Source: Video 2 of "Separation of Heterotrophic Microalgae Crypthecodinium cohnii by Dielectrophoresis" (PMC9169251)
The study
The authors grow the heterotrophic, lipid-producing dinoflagellate Crypthecodinium cohnii, whose cells vary in size and lipid content, and test how the cells respond to dielectrophoresis (DEP, the force of a non-uniform electric field on a polarizable particle) in a microfluidic flow cell. The force depends on cell volume and on electrical properties.

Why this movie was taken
It is the fluorescence view of the DEP experiment; a separate video shows brightfield. Cells were made non-motile by centrifugation and stained with Nile red, which reports neutral lipid (brighter = more lipid); the text describes day 4 cells. They are pumped (20 µL/h) through a channel 500 µm wide and 40 µm high, past a slanted pair of top and bottom metal electrodes, 20 µm wide, with AC voltage at 10 Vpp (1 MHz in the text, 10 MHz in the supplement). Single greyscale panel; nothing labelled except a 20 µm scale bar. Videos were recorded at 35 frames per second; no clock is printed. The flow direction in this view is not stated.

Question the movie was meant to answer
What paths do cells of different Nile red brightness take when they reach the powered electrode pair?

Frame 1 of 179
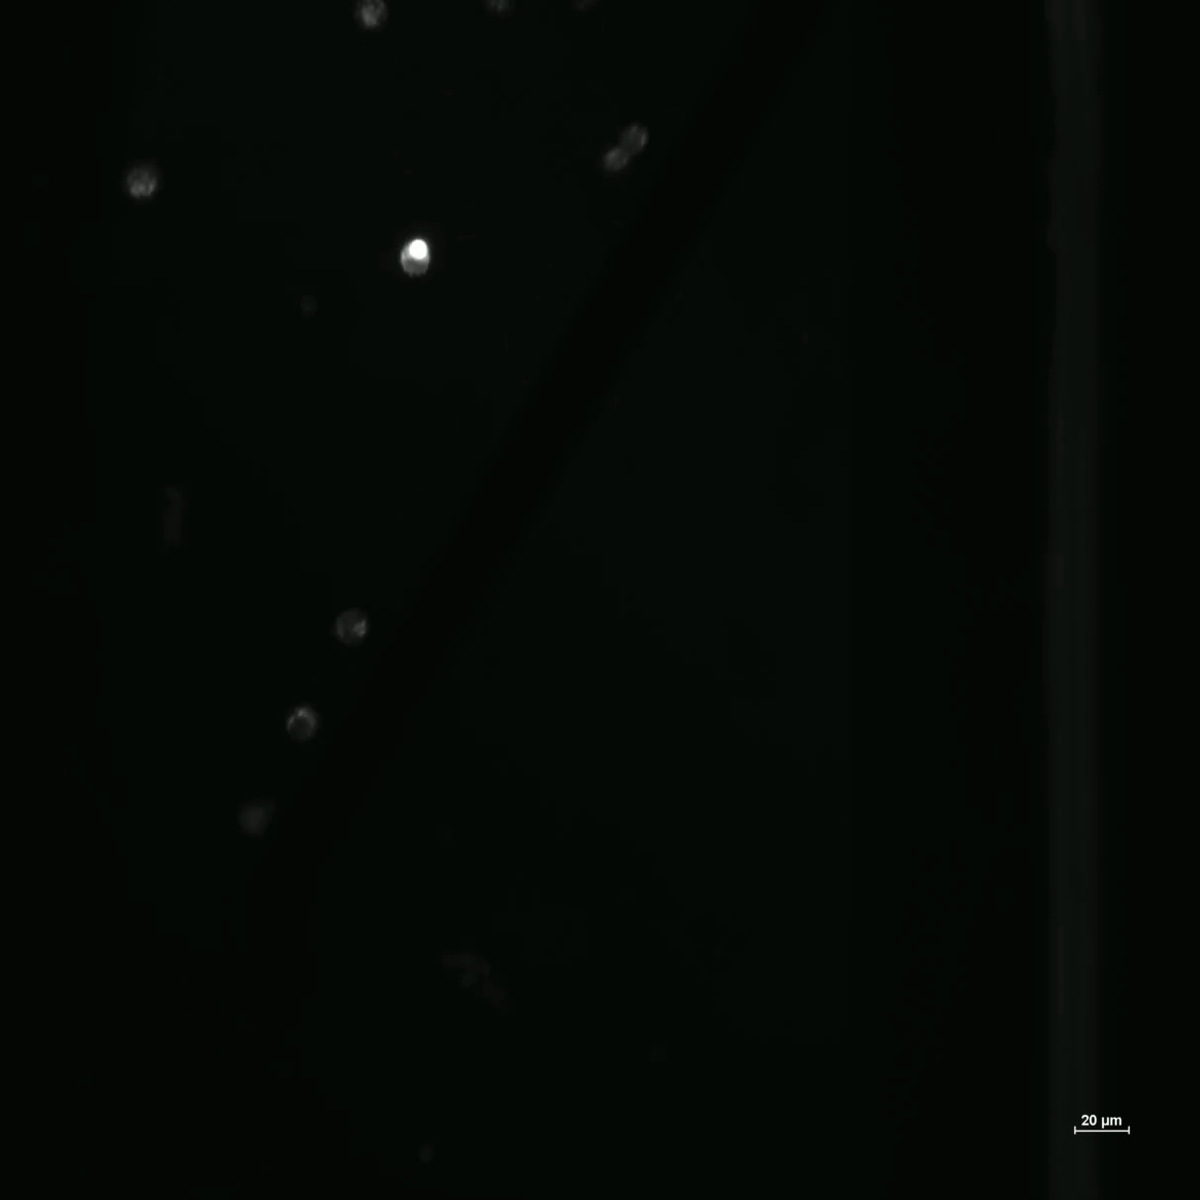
Crypthecodinium cohnii is a colourless dinoflagellate that lives on external organic carbon and stores the surplus as neutral lipid, mainly triacylglycerol rich in DHA, in cytoplasmic droplets. Nile red reports that store. These cells cannot swim, so flow and electrical force should set their paths. A living cell is a conducting cytoplasm inside a thin insulating membrane. At megahertz frequencies the field increasingly bypasses the membrane and polarizes the interior, where insulating lipid could lower the response. Force also scales with volume, so size could mask or mimic a lipid effect. The experiment asks whether lipid-rich and lipid-poor cells part ways at the slanted electrodes, seen here as the dark diagonal band.

The population is already heterogeneous: one cell carries a very bright globule filling much of one end, while similarly sized neighbours, roughly 12 µm across, show only faint patches or a peripheral crescent. A joined pair beside the band may be daughters or two adhering cells. All the clearly stained cells lie on one side of the band, and three dim ones line up parallel to its edge with a small gap. That suggests the field is already repelling them (negative DEP), but one still frame cannot establish deflection or flow direction.

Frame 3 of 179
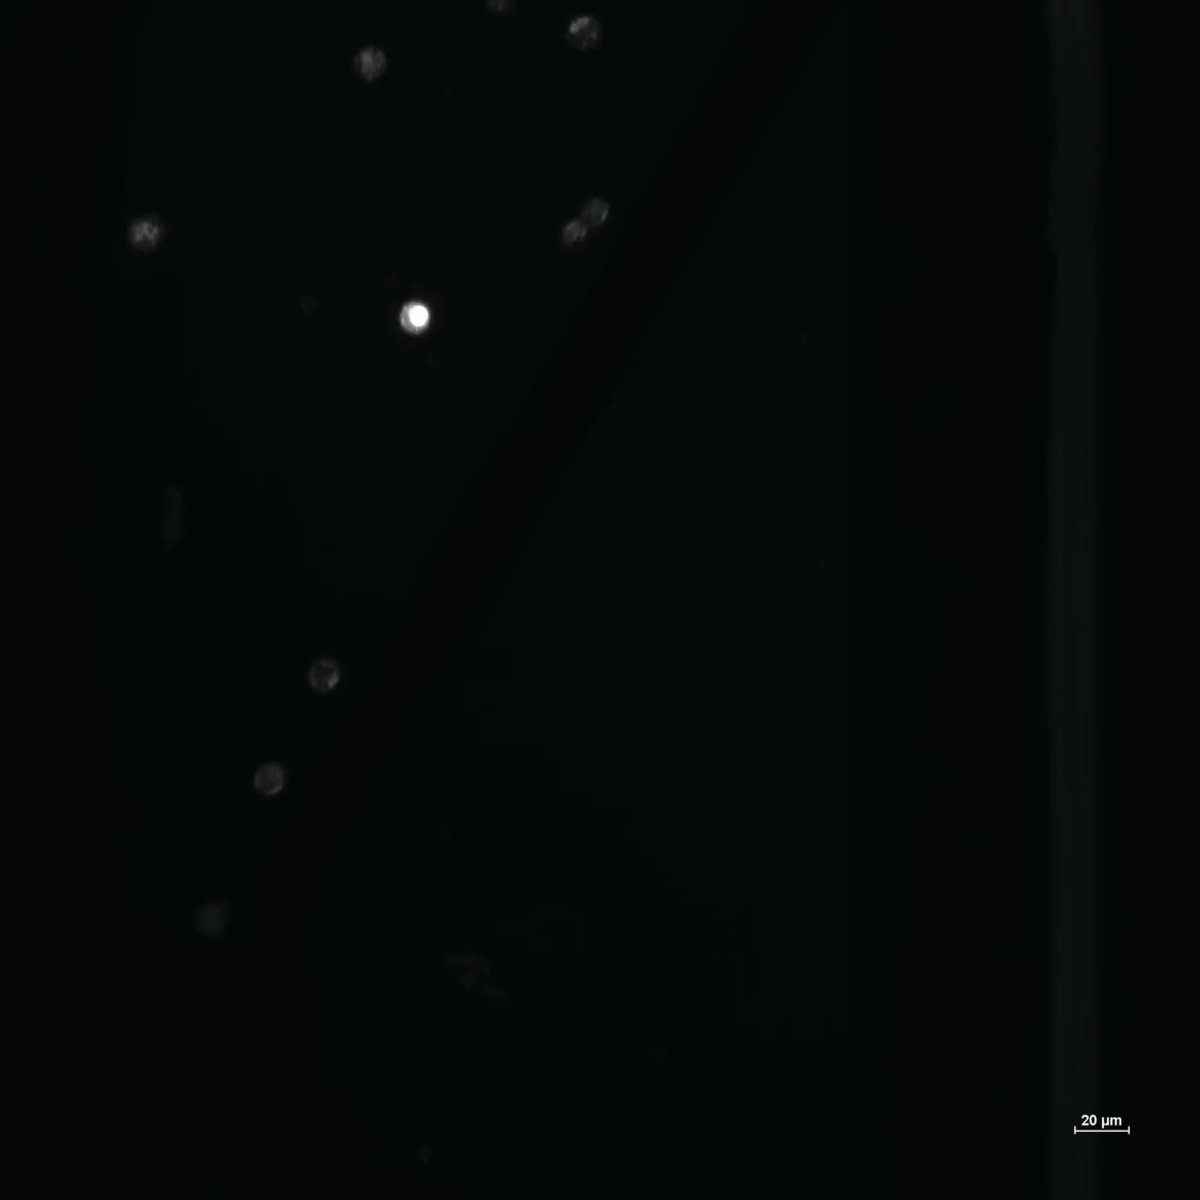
The field is now steering cells: those at the electrode edge slide along it instead of crossing, as expected for negative DEP. Cells well upstream, including the lipid-rich one, drift straight with the flow. The joined pair and the two dim cells beside the band move obliquely, almost parallel to it and with no visible crossing. This supports the earlier guess of repulsion and fixes the flow direction, from the pair toward the three dim cells. At 35 frames per second, free cells travel about 17–23 µm in 57 ms, or 300–400 µm/s, plausible for 20 µL/h in this channel. The leading dim cell passes where the slanted stretch ends and the metal bends to run with the flow, and it turns more downstream, probably as the sideways force fades.

The lipid-rich cell's globule shifts from one end toward the middle in two frames, so the cell is probably tumbling in shear, not remodelling its store. It has not reached the electrodes, so its lipid-dependent response remains untested.

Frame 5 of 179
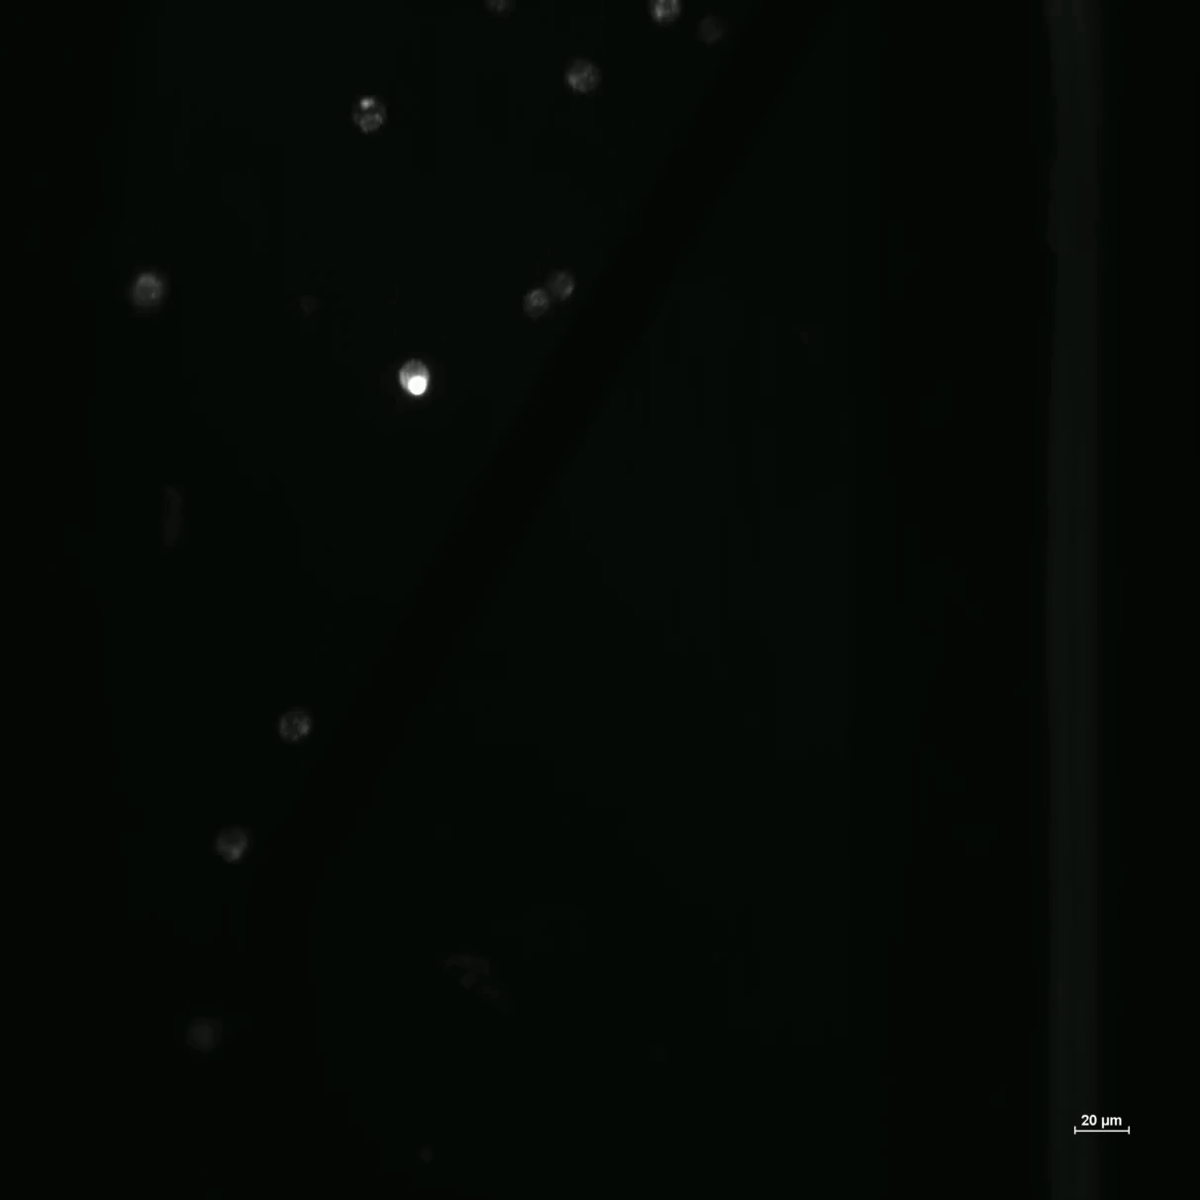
The electrodes are still holding back the cells that reach them, now with clearer evidence of negative DEP. The two dim cells slide closely parallel to the electrode edge, and the joined pair almost does, still attached. The leading dim cell, past the slanted stretch, runs nearly straight downstream, supporting the idea that the sideways force has faded.

That released cell travels about 42 µm in 57 ms, roughly twice the 16–22 µm of the free upstream cells. Repulsion from top and bottom electrodes should push cells toward mid-height, where flow is fastest; the pair's higher downstream speed fits this too. Height probably isn't the whole explanation, as ideal mid-channel flow at the stated pump rate is only about 420 µm/s.

In the lipid-rich cell, the globule continues on to the downstream-facing end, and a bright droplet comes into view in another upstream cell, both consistent with tumbling. The lipid-rich cell remains undeflected, roughly 80 µm short of the electrode along its path, so its response is still untested.

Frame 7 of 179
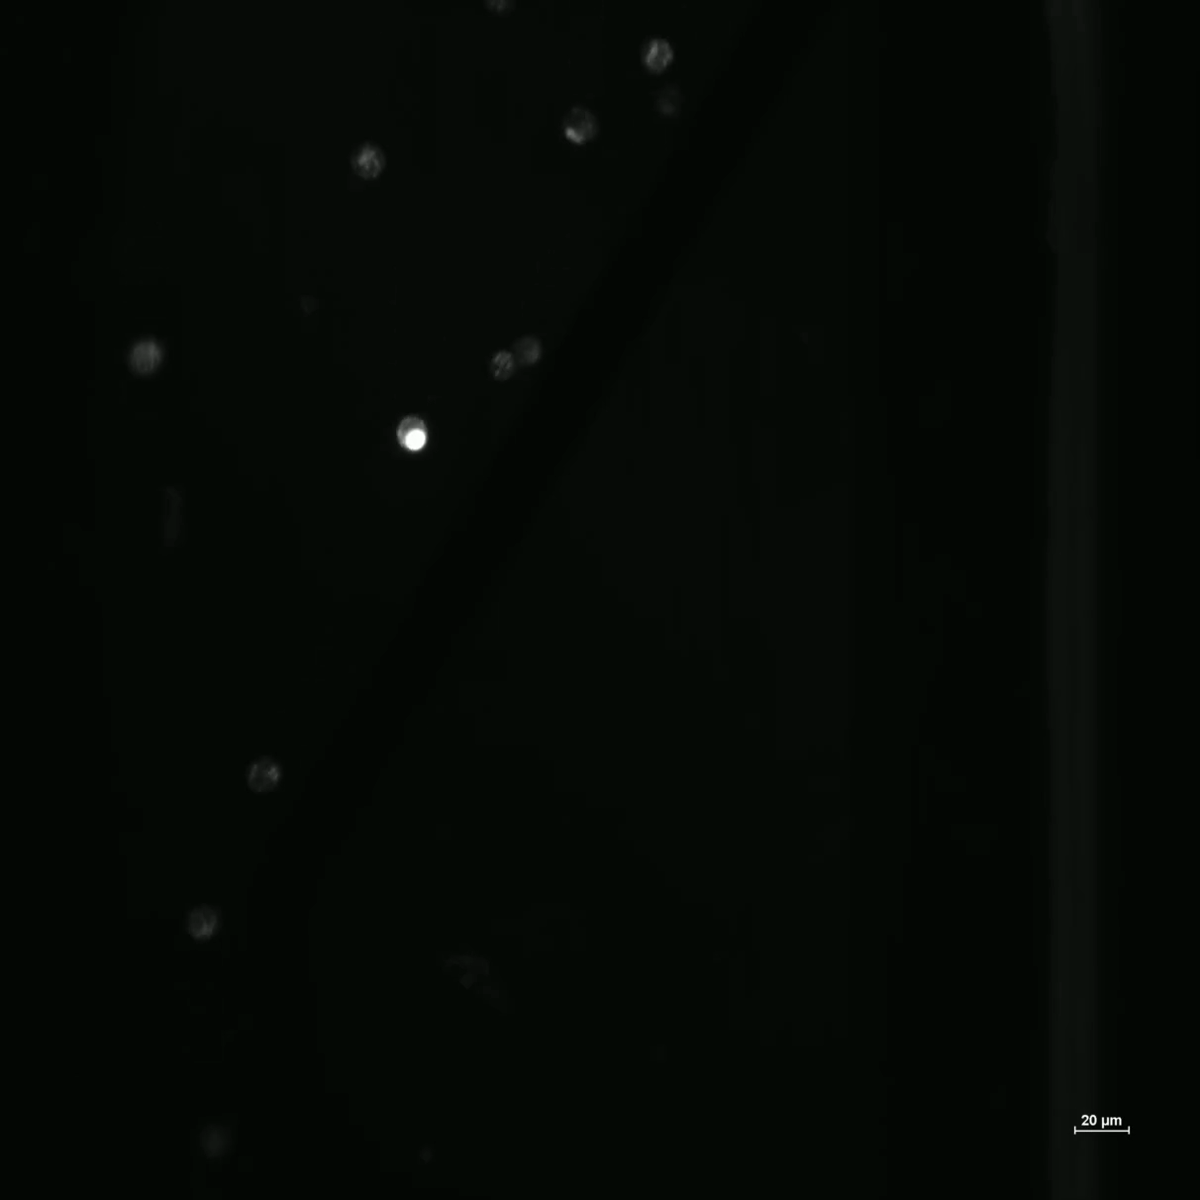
The field is diverting cells sideways while the flow carries them on. A very faint cell that has just reached the slanted electrode travels about 31 µm in 57 ms, almost parallel to its edge. A brighter cell beside it, farther from the edge, runs nearly straight, so their different paths may reflect position in the field rather than lipid. The joined pair also keeps sliding without crossing. "Holding back" in my last note was too strong, because these cells still advance downstream about as fast as free ones.

The second dim cell now repeats the leader's release: near the end of the slant it speeds up and turns downstream, consistent with a fading sideways force. The leader, blurred enough to make its Nile red level uncertain, even drifts slightly back toward the electrode side.

The pair barely rotates while single cells show new droplet faces. Electrical alignment is possible, but unproven. The lipid-rich cell still flows straight, roughly 60 µm short of the electrode.

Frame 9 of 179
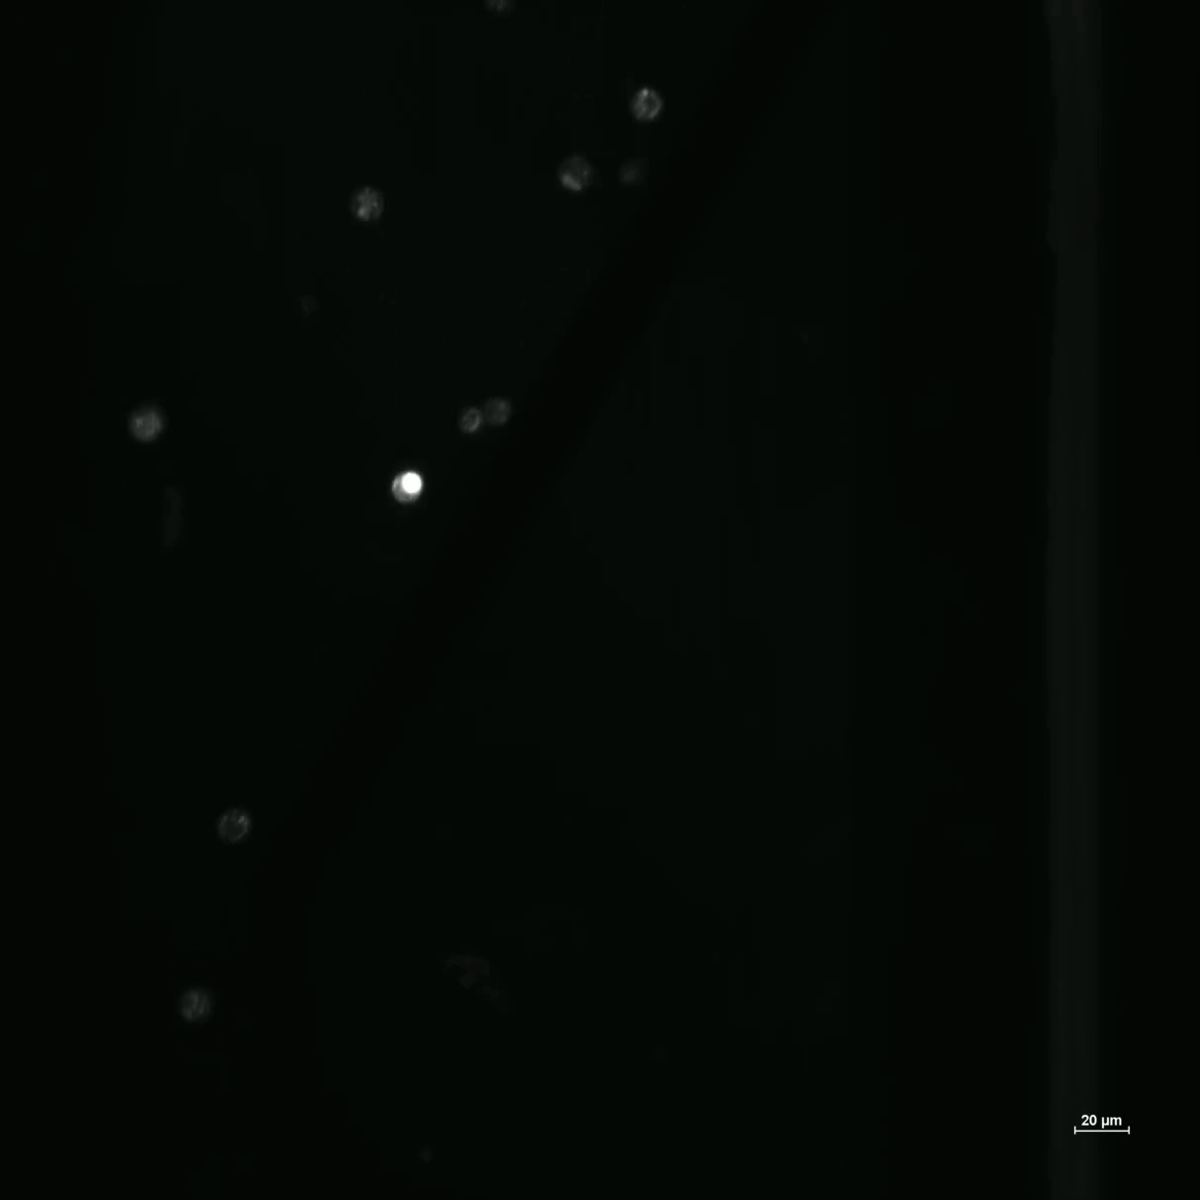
The electrodes are beginning to gather cells into a shared lane along the upstream edge. The very faint cell keeps sliding along the edge, covering about 29 µm in 57 ms against 16–24 µm for freely carried cells, and nearly catches up with a brighter cell that is still flowing almost straight. The moderately bright cell behind them, still more than a cell's width from the electrode, now drifts slightly toward the lane, so deflection is probably starting as it enters the stronger field. The last dim cell still follows the slant, while the released one ahead speeds downstream at about 30 µm per 57 ms.

The attached pair swings by about 12° as it slides, which weakens my suggestion that the field was holding it in a fixed orientation.

In the lipid-rich cell, the globule swings to the upstream, electrode-facing side, consistent with continued tumbling. The cell's tiny sideways drift, under 2 µm, is too small to count as a lipid-dependent response; it remains about 40–50 µm short of the electrode along its path.

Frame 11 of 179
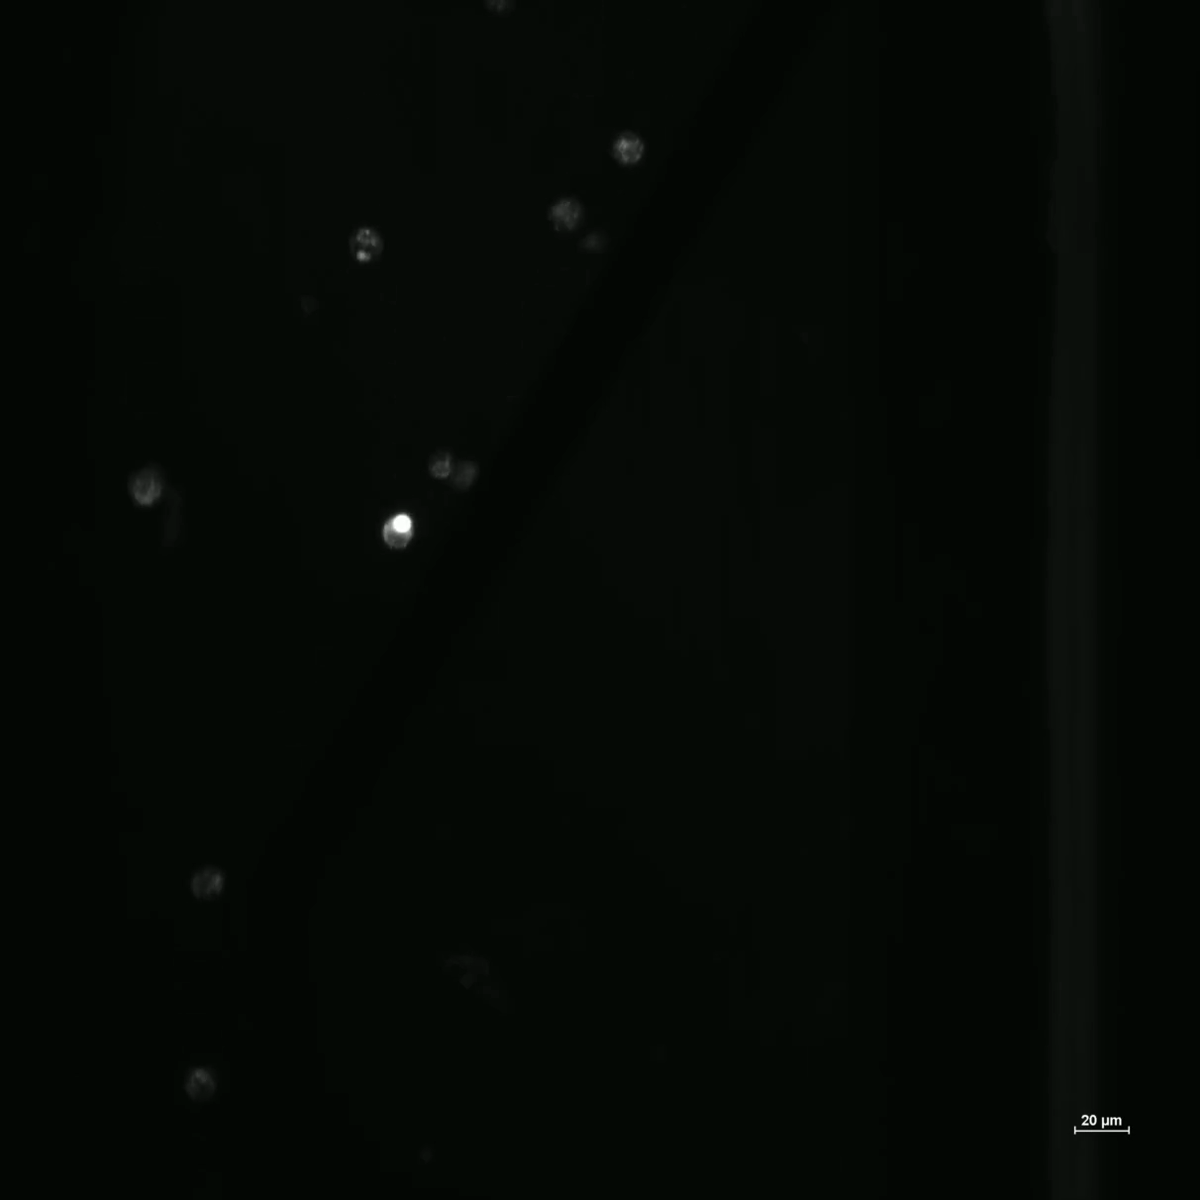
The electrode's repulsion now appears to reach the lipid-rich cell. It moves about 17 µm in 57 ms and drifts almost 4 µm sideways, away from the electrode and at roughly 12° to the flow, where earlier it went nearly straight. A much dimmer cell at a comparable distance from the slant, also free until now, turns by about 15°. This first comparison shows no obvious lipid effect, though neither cell has reached the edge and their heights in the channel are unknown. The single cell behind the dim one bends more, about 23°, so proximity to the field still explains the paths better than Nile red brightness.

The very faint cell slides about 30 µm along the edge and overtakes its brighter neighbour, consistent with lifting or lowering toward faster mid-height flow.

The attached pair keeps to the edge but swings roughly 40°, arguing further against a fixed electrical orientation. The lipid-rich cell's globule stays on its upstream, electrode-facing side, so its tumbling has apparently slowed, perhaps because shear is weaker at its present height.

